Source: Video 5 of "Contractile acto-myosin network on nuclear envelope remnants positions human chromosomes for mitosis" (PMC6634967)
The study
The authors film living human U2OS cells entering mitosis and measure how widely the chromosomes are scattered in space, as the volume of the smallest convex 3D shape enclosing them. The cells carry cdk1-as, a CDK1 version blocked by the drug 1NM-PP1; they are held in G2 and washed free of the drug so that they enter mitosis together.

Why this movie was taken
It tests the role of myosin II, an actin-based motor. Left panel ("Control"): a cell given the solvent DMSO. Right panel ("pnBB"): a cell given 50 µM para-nitroblebbistatin, a photostable myosin II inhibitor. Grey-white signal is SiR-DNA, which stains DNA; microtubules, actin and the nuclear envelope are not shown. The corresponding figure images are z-projections. Frames are 2 min apart, played at 600x; about 13 distinct time points, no printed clock. Scale bar 10 µm.

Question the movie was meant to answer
How does the spatial distribution of the chromosomes change over early mitosis, and does it differ when myosin II is inhibited?

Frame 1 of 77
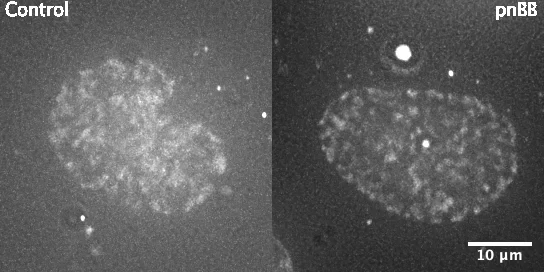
Both cells are just beginning mitosis, with their chromosomes still spread through a whole nucleus. Once 1NM-PP1 is washed out, cdk1-as can work again and phosphorylate its targets. CDK1 activity normally drives condensin-dependent compaction and disassembly of the lamina and nuclear pores, and converts the microtubule array into a spindle. After the envelope breaks down, microtubules must reach every kinetochore, so widely scattered chromosomes are harder to capture. Dynein and other motors at kinetochores and chromosome arms gather them, but actin filaments pulled by myosin II could also push or draw chromosomes inward. Para-nitroblebbistatin tests this by holding myosin II in a state that binds actin weakly and makes no force.

SiR-DNA shows chromatin as coarse patches, many lining the nuclear edge, rather than separate rods, which fits G2 to early prophase. The sharp chromatin boundary suggests that the envelope still confines it, although the envelope itself is unlabelled. Each nucleus is about 30 µm long; the control is deeply notched and the pnBB nucleus a smooth oval. That is probably ordinary variation between cells, so each cell's later scattering is best compared with its own start. The intense round specks, mostly outside the nuclei, are probably dye or drug aggregates, not chromosomes.

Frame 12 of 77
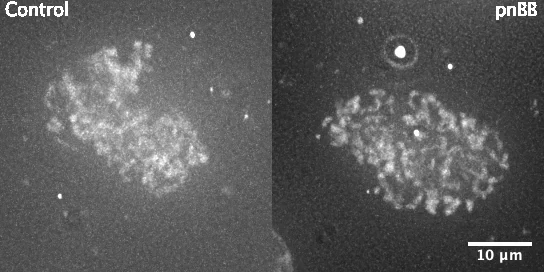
Both cells appear to have passed from prophase into prometaphase in about 4 min. Condensin-driven compaction has gathered the chromatin into thick clumps and short rods with dark gaps between them, clearest in the pnBB cell, so blocking myosin II has not visibly prevented condensation. At the 2 min step in between, both chromatin outlines were still continuous; now they are ragged, with chromosomes jutting out singly. Nuclear envelope breakdown therefore probably fell in the last 2 min, although the envelope is unlabelled.

Chromosomes are already moving inward in both cells, and to a similar extent: the convex outline around each projected territory has fallen to about three quarters of its starting area. Only the pattern differs. In the control, the flank opposite the notch is drawn in, leaving a bent band with a few chromosomes trailing at one end. The pnBB territory stays about 30 µm long but narrows from about 23 to 19 µm as one flank caves in. About half of the shrinkage in each cell came in the first 2 min, while the outlines were still continuous, so cell rounding or an earlier breakdown could contribute. In this pair, then, the drug has not slowed early gathering. Microtubules, unseen here, could be doing this work. A later study reports that pnBB's effect on chromosome scattering appeared only 8 min after envelope breakdown, and suspects partial inhibition (PMC13258745).

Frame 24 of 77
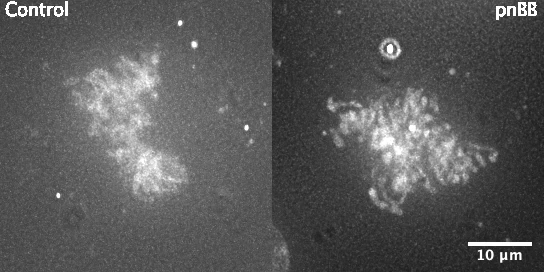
Chromosome gathering is now well under way in both cells, so inward movement does not require full myosin II activity, but the two cells now begin to diverge. In each, the chromatin covers just under half of its starting area, yet the convex outline falls to about half in the control and only to about 60% in the pnBB cell. The pnBB bulk draws in mostly in the first 2 min: the flanks cave in further and chromatin piles up near the middle. Over the next 2 min, rod-like chromosomes become clearer, many at the edges pointing inward. That arrangement probably reflects kinetochores being drawn along spindle microtubules with the arms trailing, although neither is labelled.

The difference lies at the edge. Groups of pnBB chromosomes stay out at the old periphery, including a curved pair of arms at one side, leaving a star about 28 µm long and still about 19 µm across its short axis. Because a convex hull is set by its outermost chromosomes, these stragglers keep scattering high. The control shrinks to about 25 by 15 µm, as two lobes joined by a narrow waist, with fewer isolated chromosomes. Myosin II may therefore help bring in peripheral chromosomes, but the split comes only about 4-6 min after probable breakdown, earlier than pnBB's reported effect, so ordinary variation between cells and the control's original notch could also contribute.

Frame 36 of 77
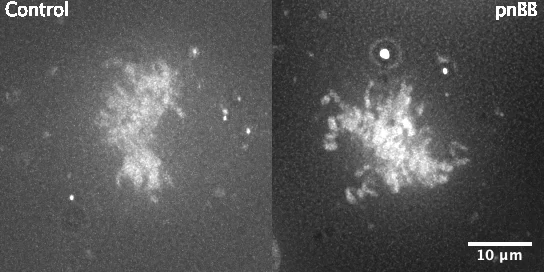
Chromosome gathering has slowed in both cells, and the pnBB cell is splitting into a compact mass and a set of stragglers. Over these 4 min its central chromosomes pack into a denser, brighter band, probably as spindle microtubules capture more kinetochores. Several short, thick chromosomes at one end, a pair on a flank and a looped one at the other end lag behind, and the gaps around some of them widen, mainly because the main mass draws away from them. They have probably not yet been captured or carried inward efficiently. The pnBB territory still shortens, from about 28 to 25 µm, but it stays about 18 µm across, so these outliers keep its convex outline at roughly 55% of the start although the bulk has compacted.

The control slows too: its wide lobe narrows, its length falls only to about 23 µm, and its convex outline reaches about 45% of the start, with arms protruding but few chromosomes left isolated. Lengths alone no longer separate the cells much, but the control is about 14 µm across its short axis. The clearer contrast is thus peripheral stragglers, consistent with myosin II helping to clear the periphery, though still one cell each.

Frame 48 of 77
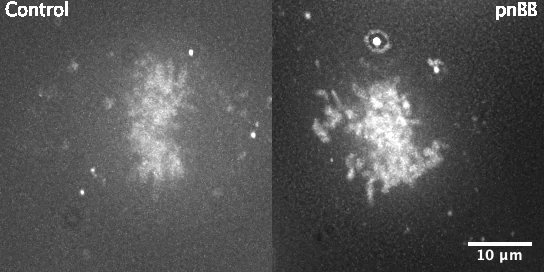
Congression is now bringing the control chromosomes toward a metaphase-like plate, while the pnBB cell is recovering some of its outliers. Over these 4 min the control's two lobes merge into a bar about 8-9 µm wide and 20 µm long, with its waist nearly filled and short arms projecting from the edges. This probably reflects kinetochores being balanced between the two spindle poles. The control signal is faint and blurred, so a dim straggler could be missed.

In the pnBB cell, the chromosome isolated on one flank at 2 min no longer stands apart at 4 min, and those at the lower end have drawn close to the mass. The convex outline therefore drops to a little under half of its start, closing some of the distance to the control. Outliers can thus still be retrieved with myosin II inhibited, probably by microtubule motors. On the opposite flank, however, several rods remain outside; one ring-like group has reoriented into an oblique rod without joining. They may be uncaptured or sitting near an unseen spindle pole. The inhibition thus looks more like delayed gathering than blocked gathering.

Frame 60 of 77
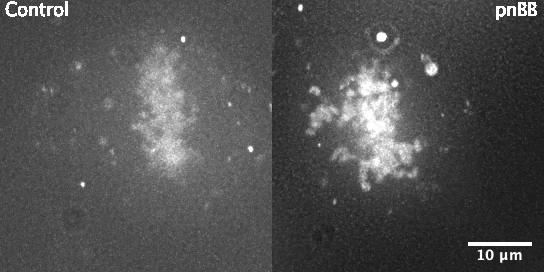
Both cells are forming a plate, but in the pnBB cell some chromosomes still lie well to one side of it. The control bar narrows slightly, to roughly 7-8 µm, while staying about 20 µm long, as expected when kinetochores attach to both poles and arms are pushed toward the equator. Its edges are too faint to call alignment complete.

The pnBB main mass also becomes a narrower band, so this cell too can probably build a working spindle. Its convex outline nevertheless stays at about half of its start, because the stragglers set it. As the lobe on one flank draws in, it leaves a single chromosome behind at 2 min, which no longer stands apart by 4 min. The opposite flank is slower: one chromosome remains separate and a cluster hangs just off the band, reaching about 10 µm from its middle. That is the side where a pole would lie, so these may be polar chromosomes, which in other cells need the kinesin CENP-E to congress (PMC12540835). More chromosomes behind the poles have been reported with pnBB (PMC13258745), so poor early clearance could have stranded them there.

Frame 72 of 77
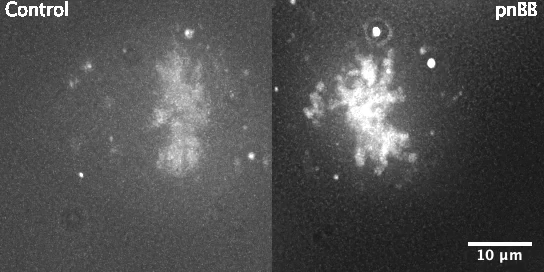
The control plate has stopped changing size, while the pnBB band still compacts slowly, and about 20 min after probable envelope breakdown neither cell has visibly entered anaphase. The control remains a bar about 20 µm long and 7-8 µm wide, but a waist sets off one rounded end again and a clump juts from one flank. Its chromosomes therefore still shift within a plate of steady size, and full alignment is not yet shown, although tilting of the plate in this faint signal could also reveal the waist.

In the pnBB cell, a protrusion on the polar-side flank is drawn into the mass within 2 min, the band narrows slightly, and chromosome arms stand out more distinctly around its edges. The stranded cluster behaves differently: chromatin seems to bridge it to the band at 2 min, but by 4 min a gap separates them. The nearby lone chromosome now lies with this cluster, whose outer edge is still about 10 µm from the band's middle. Probably these chromosomes are held near a pole without stable attachment to both poles. In other cells, unattached kinetochores keep the spindle checkpoint on. Their persistence supports myosin II inhibition delaying the last stragglers most, still in one cell.

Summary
When cdk1-as is released from 1NM-PP1, chromosomes condense and leave the nucleus, and the cell must then gather them for attachment to both spindle poles. At 0 min (frame 1), chromatin filled two nuclei about 30 µm long. By 4 min it had formed thick rods with ragged outlines, so nuclear envelope breakdown probably fell between 2 and 4 min. Both territories had by then shrunk equally, to about three quarters of their starting convex outline in projection. They diverged by 8 min: about half in the control against 60% in the pnBB cell, whose bulk collapsed into a star with chromosomes left at the old periphery. From 12 to 20 min both cells built a plate-like band, probably through microtubule capture and motors, which are unlabelled here. The pnBB cell retrieved several outliers, but a cluster still reached about 10 µm from the band's middle at 24 min. The control bar held its size, about 20 by 7-8 µm, and regained a waist. Neither cell had visibly entered anaphase by 24 min.

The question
The movie answers partly. Scattering falls in both cells, fastest in the first 6-8 min, then more slowly as a plate forms (frames 1, 12, 24, 36 and 60). With myosin II inhibited, inward movement starts just as early (frame 12), but peripheral chromosomes persist (frames 24 to 72) and hold the convex outline at about 55% at 12 min and just over 40% at 24 min, against about 45% and a third in the control, although the bulk compacts equally. This supports myosin II speeding the clearance of peripheral chromosomes without being essential for gathering. Other work suspects that pnBB inhibits only partially, so a larger role is possible; it also describes an actomyosin network on the cytoplasmic side of the nuclear envelope that contracts after breakdown and pushes chromosomes inward (PMC13258745). One cell per condition, different starting nuclear shapes, a faint control and apparently projected images prevent a firm conclusion; hull volumes from many cells are needed.

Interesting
First, the last pnBB stragglers lie on one side of the band (frames 60 and 72). They may be polar chromosomes stranded behind a pole by poor early gathering, as reported for pnBB in other cells (PMC13258745). I am moderately confident that they are unaligned, but less so of the cause: a control in a companion movie also had outlying chromosomes, though only briefly. Labelled centrosomes, kinetochores and Mad2, with partial CENP-E inhibition, would test this.

Second, the pnBB bulk compacts as fast as the control's throughout, without a delay. A second, probably microtubule-based system may do most of this. In a companion movie, a cell given nocodazole and pnBB together kept about 90% of its projected outline over 24 min, whereas a nocodazole-only cell in another shrank to about half. I am fairly confident that microtubules matter here, but not of which motor. Dynein or kinesin inhibition combined with pnBB would show this.

Third, the control's notch seems to persist as a two-lobed territory and a returning waist (frames 1, 24, 36 and 72). Prophase nuclear shape may influence congression, but tilt or coincidence could explain the late waist, so my confidence is low. Tracking labelled kinetochores in 3D through many notched and oval nuclei would test it.

